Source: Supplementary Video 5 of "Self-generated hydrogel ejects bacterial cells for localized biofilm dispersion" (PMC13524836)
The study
The authors grow large B. subtilis biofilms (strain NCIB 3610) in a microfluidic chamber 6 µm high, film them for up to days, and test whether the secreted polymer poly-γ-glutamic acid (γ-PGA), a water-absorbing hydrogel, affects how the community is held together or released.

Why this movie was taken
It follows a strain engineered to overproduce γ-PGA, with the capBCAE operon under an IPTG-inducible promoter. The medium is MSgg with 30 mM D-glutamic acid (substrate for γ-PGA) and 1 mM IPTG, supplied continuously at 30 °C, without the starvation step used in other experiments. Single panel, phase contrast, 10× objective, no fluorescent marker. The white-edged square at lower right is the cell trap (200 × 200 µm) where the biofilm anchors. The yellow arrow shows media flow, right to left. The printed clock is in hours, 24.00 to 30.75 h; 28 frames, 15 min apart. Scale bar 100 µm.

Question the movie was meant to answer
How do the size, shape and structure of a γ-PGA-overproducing biofilm change over time under flow?

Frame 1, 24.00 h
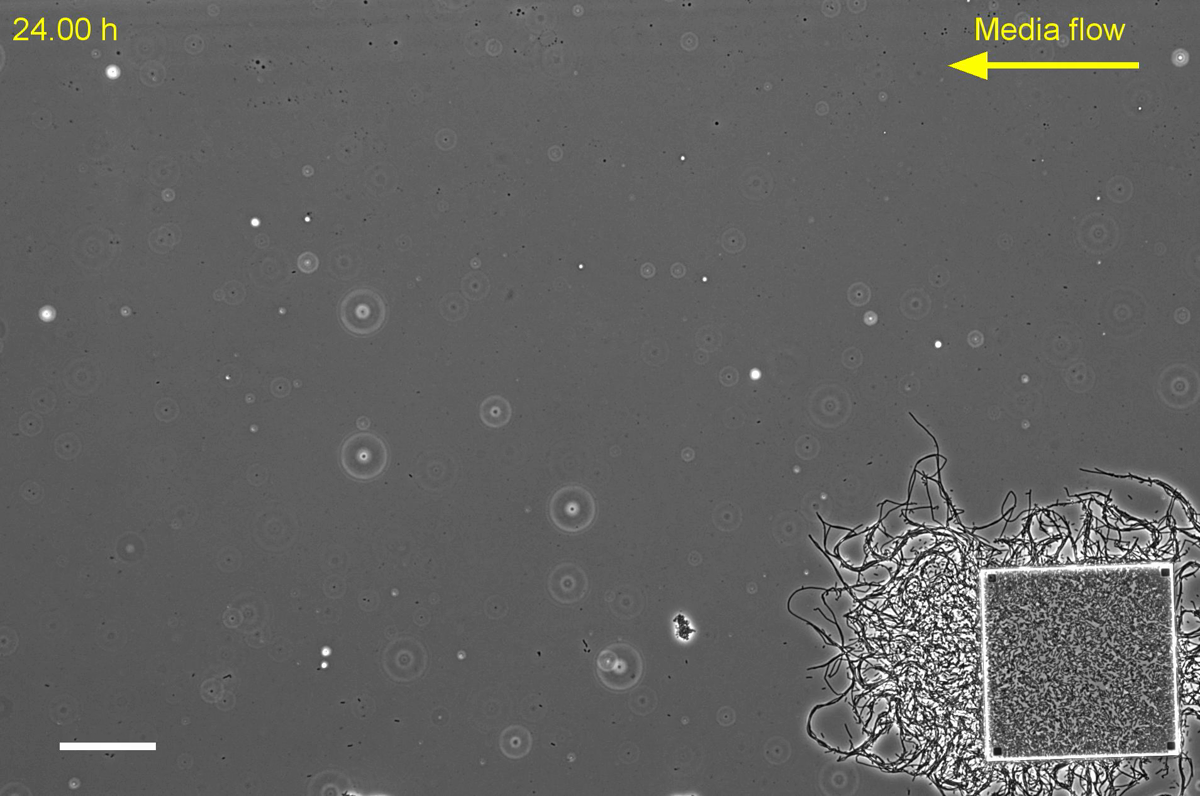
The system is a young *B. subtilis* biofilm growing from a cell trap in a 6 µm high chamber, so it spreads mainly sideways as a thin sheet. In biofilms of this species, matrix-producing cells typically keep dividing without separating, forming long chains that secreted exopolysaccharide and TasA fibres bind together. Here IPTG also drives capBCAE, whose membrane-bound enzymes polymerise glutamate into γ-PGA and export it. This highly charged polymer draws in water and swells, while exopolysaccharide acts as the cross-linker (PMC12934947), so an excess could either fill and cushion the community or push cells apart and weaken their cohesion against flow. The movie tests which prevails while nutrients remain plentiful. Phase contrast shows cells but not the gel itself, so γ-PGA has to be inferred from how cells are spaced and move.

At 24 h the biofilm is small and anchored. Cells pack the trap and have spread up to about 200 µm downstream but mostly only 40-75 µm to the side, although one looped strand already reaches about 160 µm. Next to the trap the chains form a dense tangle; at the rim they loosen into long loops with medium-filled gaps, some reaching across the flow rather than trailing with it. Downstream, only a clump about 20 µm wide and scattered short cells are present, possibly shed earlier, so no large-scale release is evident yet.

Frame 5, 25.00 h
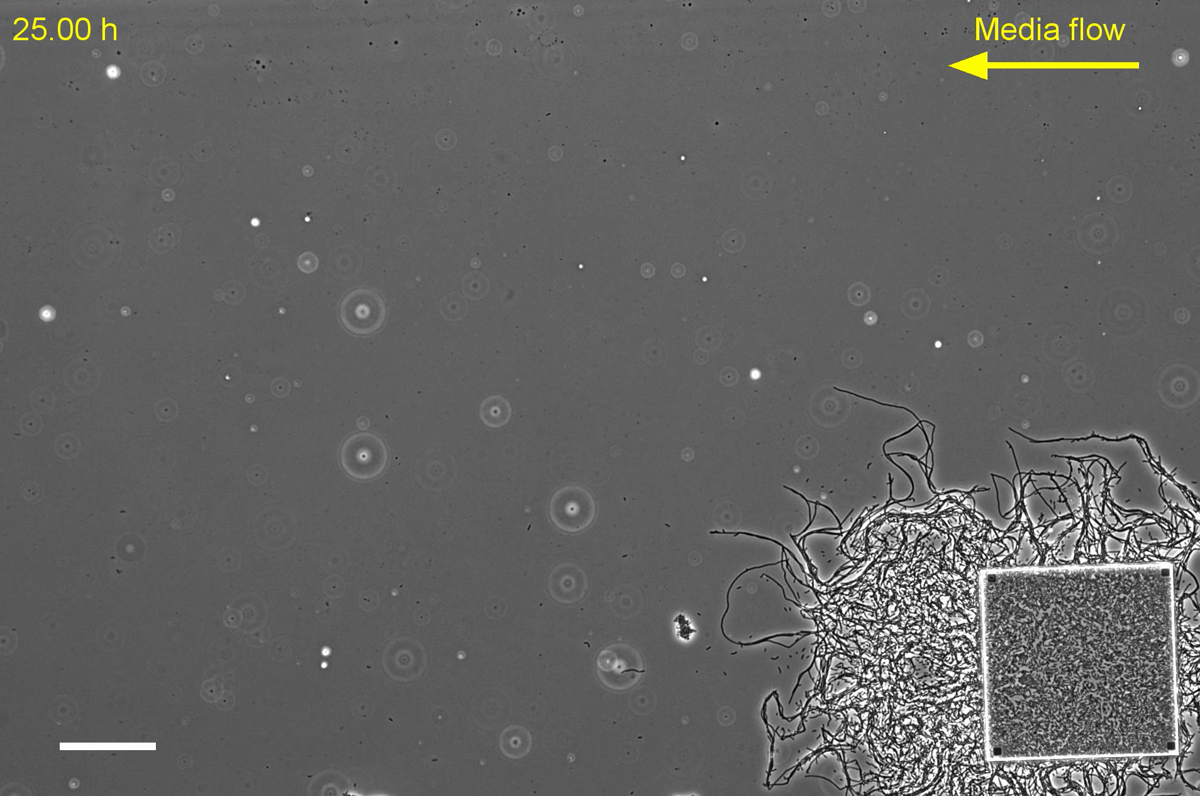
The biofilm is expanding because its chained cells keep growing and dividing, and new length made inside the tangle probably pushes older chains outward. The dense mass downstream of the trap advances about 40-50 µm, its gaps filling with more chains, and the ground covered outside the trap grows by about 40%. At the rim the loops enlarge while keeping recognisable shapes, and the farthest tips now reach about 280 µm from the trap. The spread is gradual, as expected of growth rather than sudden sliding.

Flow shapes this growth: free ends beside the trap lengthen and lean downstream, yet their bases hold and the large loops stay attached.

More short cells sit around the rim, probably separated from chains, but no large piece detaches, and the downstream clump barely changes. Medium-filled gaps persist at the edge. Swelling γ-PGA could help spread the chains, but growth alone could explain this hour.

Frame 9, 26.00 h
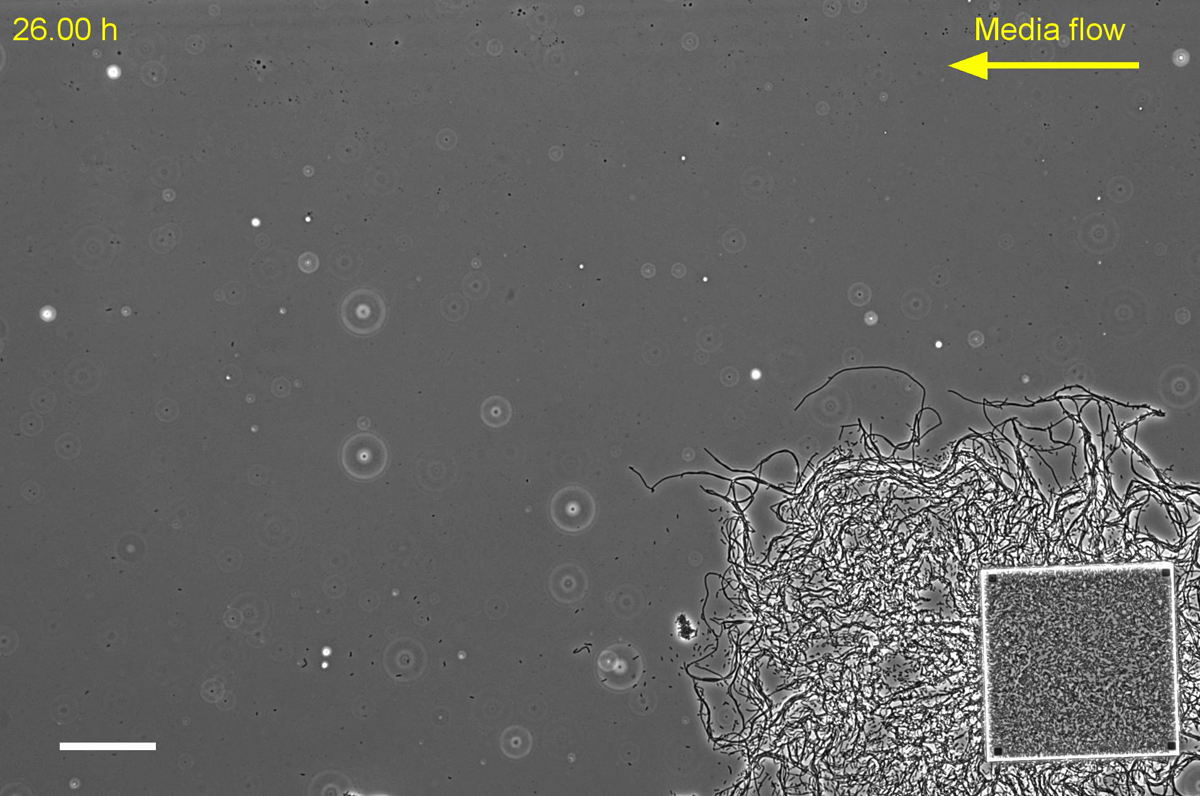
The biofilm now expands faster, and cavities begin to open beside the trap. The dense downstream front advances about 80-85 µm, nearly twice the previous hour's step, and the side facing open medium moves out about 50-70 µm. Growing chains in the mass and trap probably supply this push, with flow favouring downstream spread: covered area and the area of visible cells both rise by about half, so the community as a whole is not yet thinning. Locally, though, openings enlarge between chains near the trap, some holding short cells, so something other than packed cells fills them. Swollen γ-PGA is a plausible filler, but medium or separated chains could leave similar gaps, and the gel itself is invisible here.

Along the outer rim, chains gather into bundles that curve parallel to the edge, as if the expanding interior pushes and stretches them. The large downstream loop narrows and is drawn into the advancing rim, while free strands lengthen to about 365 µm from the trap. The colony therefore still holds together: more short cells appear around it, but no large piece breaks away.

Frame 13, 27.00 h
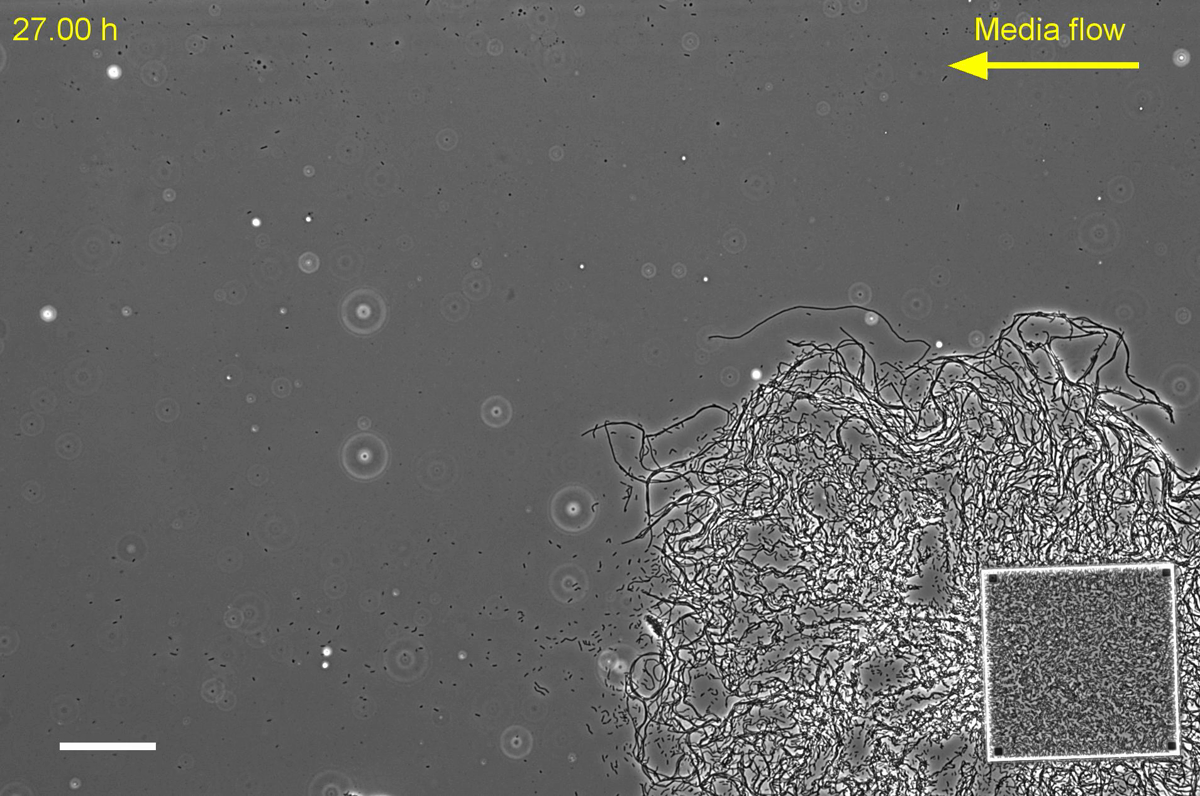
The biofilm keeps growing at a steady proportional rate, its area again rising by about half, but its cells redistribute into strands around open spaces. The side facing open medium moves out about 55-95 µm and the downstream front about 70-90 µm, so spread is now nearly even in both directions. Visible cells increase almost in step with area, so multiplication can still account for the expansion. Several rounded cavities open or widen between chains, and the one by the trap corner lengthens to nearly 100 µm. Short cells inside suggest these cavities are sheltered, perhaps filled with water-swollen γ-PGA, although trapped medium could look the same.

The bundled rim loosens into separate chains and folds deeply between two advancing lobes. I called these bundles stretched, but the fold suggests uneven pushing or buckling too. The old downstream clump stays put until the rim reaches it, then moves about 30 µm downstream with it, so the advancing chains push it.

Release increases, but in small units. A short kinked piece probably broke from a strand tip early on, yet it then stays within about 5 µm of one spot for 45 minutes despite the flow. A thickening cloud of short cells likewise lies downstream. Shed cells are therefore not all swept off; they may stick to the chamber or sit in slow flow or unseen gel. The main network remains connected and anchored.

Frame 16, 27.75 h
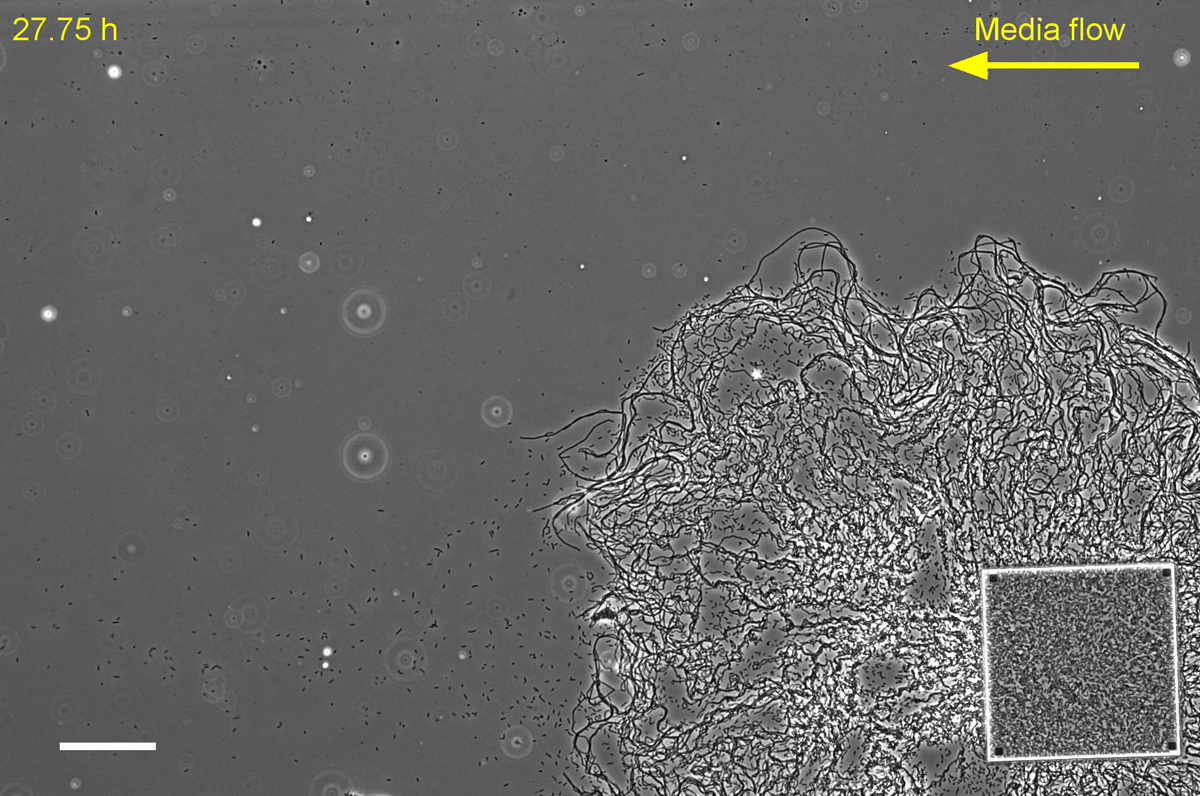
The biofilm's rim is now pulling away from the mass behind it. On the downstream lobe, the bundled chains move outward about 60 µm, crossing a speck fixed in the chamber, and a cavity nearly 90 µm wide then opens around that speck. Packed chains directly behind cannot be this arch's only push. Swelling γ-PGA could inflate the space, but chains lengthening within the arch could also bow it outward, or flow could drag it. The earlier picture of a rim pushed by the crowded interior is therefore incomplete.

Expansion is uneven: the cavity by the trap corner stays in place, the fold persists, and lobes on both sides advance. The downstream front gains about 55-95 µm, carrying the old clump about 50 µm and turning it.

Short cells scatter through the new cavity and thicken downstream, so probably more chains are separating into single cells. The long free strand folds back against the rim instead of breaking away, and the network stays connected.

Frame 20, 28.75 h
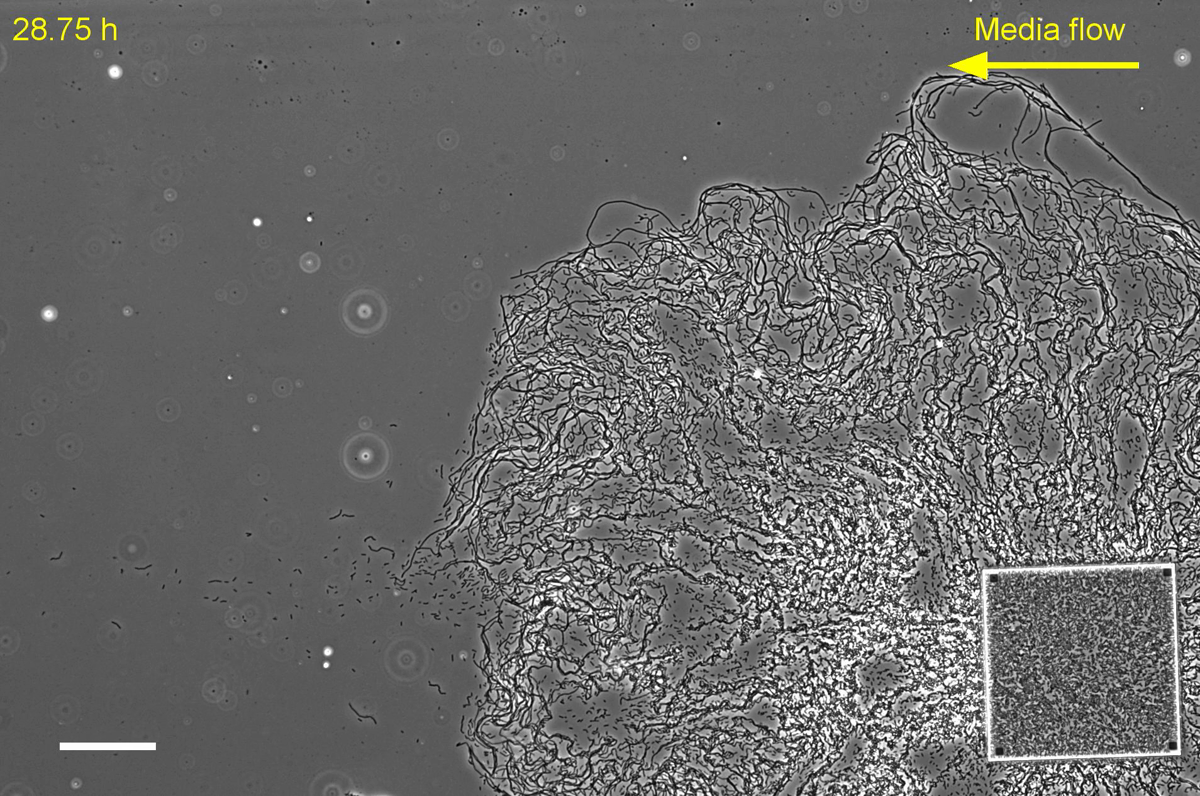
The biofilm's anchored core stays put while the outer network flows past it. The downstream front gains about 110-160 µm, faster than before, although the area keeps the same proportional pace, doubling in about 1.7 h. Chains between core and rim spread apart into strands separated by gaps that hold short cells, and visible cells now lag slightly behind the ground covered, the first sign that spacing adds to multiplication. Swollen γ-PGA or stretching by flow could supply that extra space.

Cavities in the outer network don't last: the one around the fixed speck drifts downstream, fills with chains, and gives way to a long gap. The cavity by the trap corner holds its place.

A second rim bundle then lifts off the mass facing open medium. In the last 15 minutes its crest moves outward about 80 µm while being carried about 100 µm downstream, opening a nearly cell-free space. Its straight upstream arm suggests tension, as in a loop held upstream and dragged by flow. Medium forced around the growing colony could swing it outward too; gel inflation or chain growth could contribute.

The downstream cloud of single cells thins rather than continuing to thicken, probably because flow clears it and the advancing rim overtakes it. A few short chain pieces appear there instead, suggesting that the rim now sheds fragments, while the main network holds.

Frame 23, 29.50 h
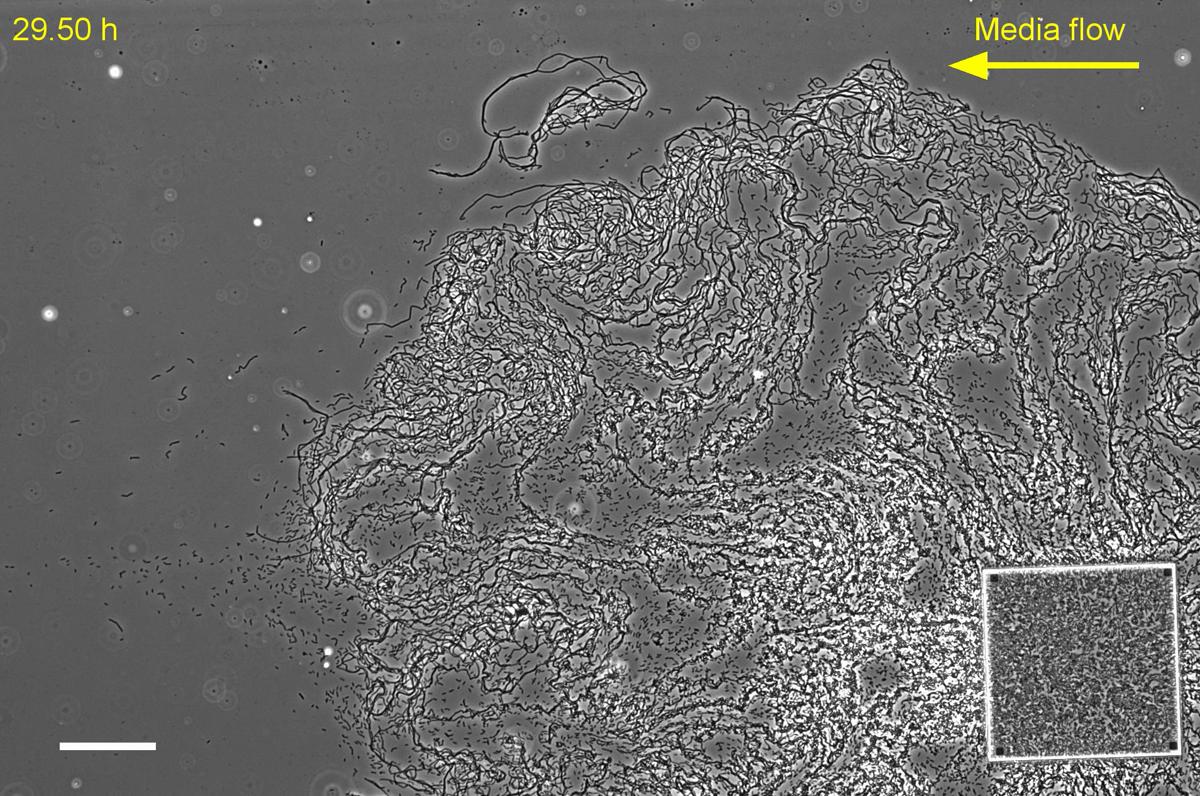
The biofilm now sheds its first large piece. By 29.00 h the arch that lifted off toward open medium has folded over downstream, with its downstream end hanging free while its upstream arm still runs taut along the margin. By 29.25 h the loop and the outer stretch of that arm are gone from the margin, and a tangled, looped bundle about 200 µm long lies about 280 µm downstream, almost certainly the same chains. The upstream hold therefore probably gave way last, which fits the tension suggested earlier. Its chains stay entangled, so the weak point is its attachment to the network. After that jump the piece creeps only about 45 µm downstream in 15 minutes, so it is not drifting freely; it may drag on the chamber or be slowed by unseen gel.

The remaining biofilm accelerates, its foremost lobe gaining about 175 µm, mostly in the later part. Lobes curl into whorls, and a wide gap holding scattered short cells opens between them and the anchored core. Lingering cells suggest shelter, consistent with swollen γ-PGA but not proof of it. Short cells and fragments now leave along more of the front, so the earlier thinning of the downstream cloud was partly temporary.

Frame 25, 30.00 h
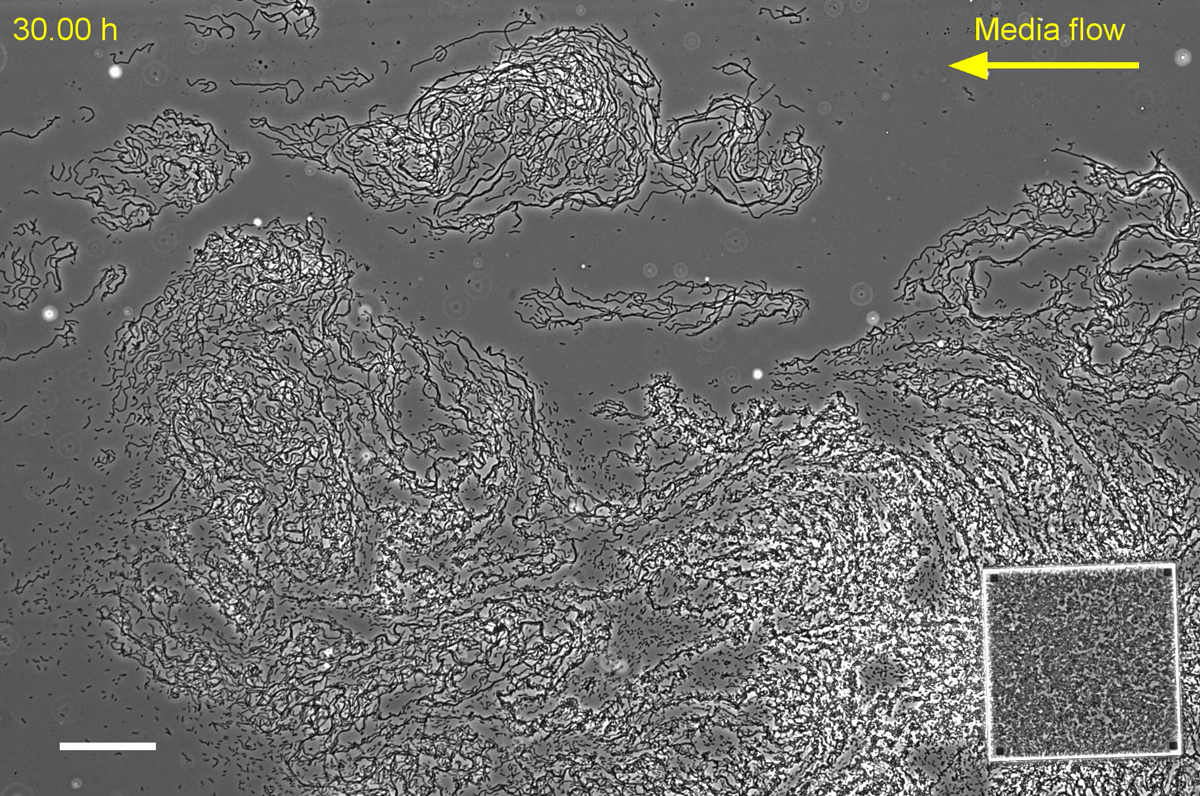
The biofilm passes from shedding pieces to breaking apart: its outer network tears from the anchored core and enters the flow as rafts of entangled chains. Failure is abrupt but prepared. At 29.75 h the network is still joined and at its largest, yet the gap between outer lobes and core has widened and a notch has opened in the margin upstream of the lobes, leaving only a few chain bridges beneath it. By the next frame an open lane replaces much of that gap, leaving a ragged edge of dense core. Chains bridging the gap were sparse, so they probably failed as drag on the enlarged lobes grew.

The largest raft, nearly 600 µm long, covers about a tenth of the area the biofilm had before the tear and is probably the former outer lobes, though upstream tissue could contribute. Several smaller rafts accompany it. Its chains stay tangled yet spaced, so cohesion within rafts outlasts attachment to the core. Invisible γ-PGA could both hold and swell them, but matrix and entanglement might suffice.

Short cells that had lingered in the gap are largely gone from the lane, so the surrounding network had probably sheltered them. The foremost lobe remains connected but shifts about 190 µm downstream, while the trap keeps its packed cells. Medium is still supplied, so bulk starvation is an unlikely trigger.

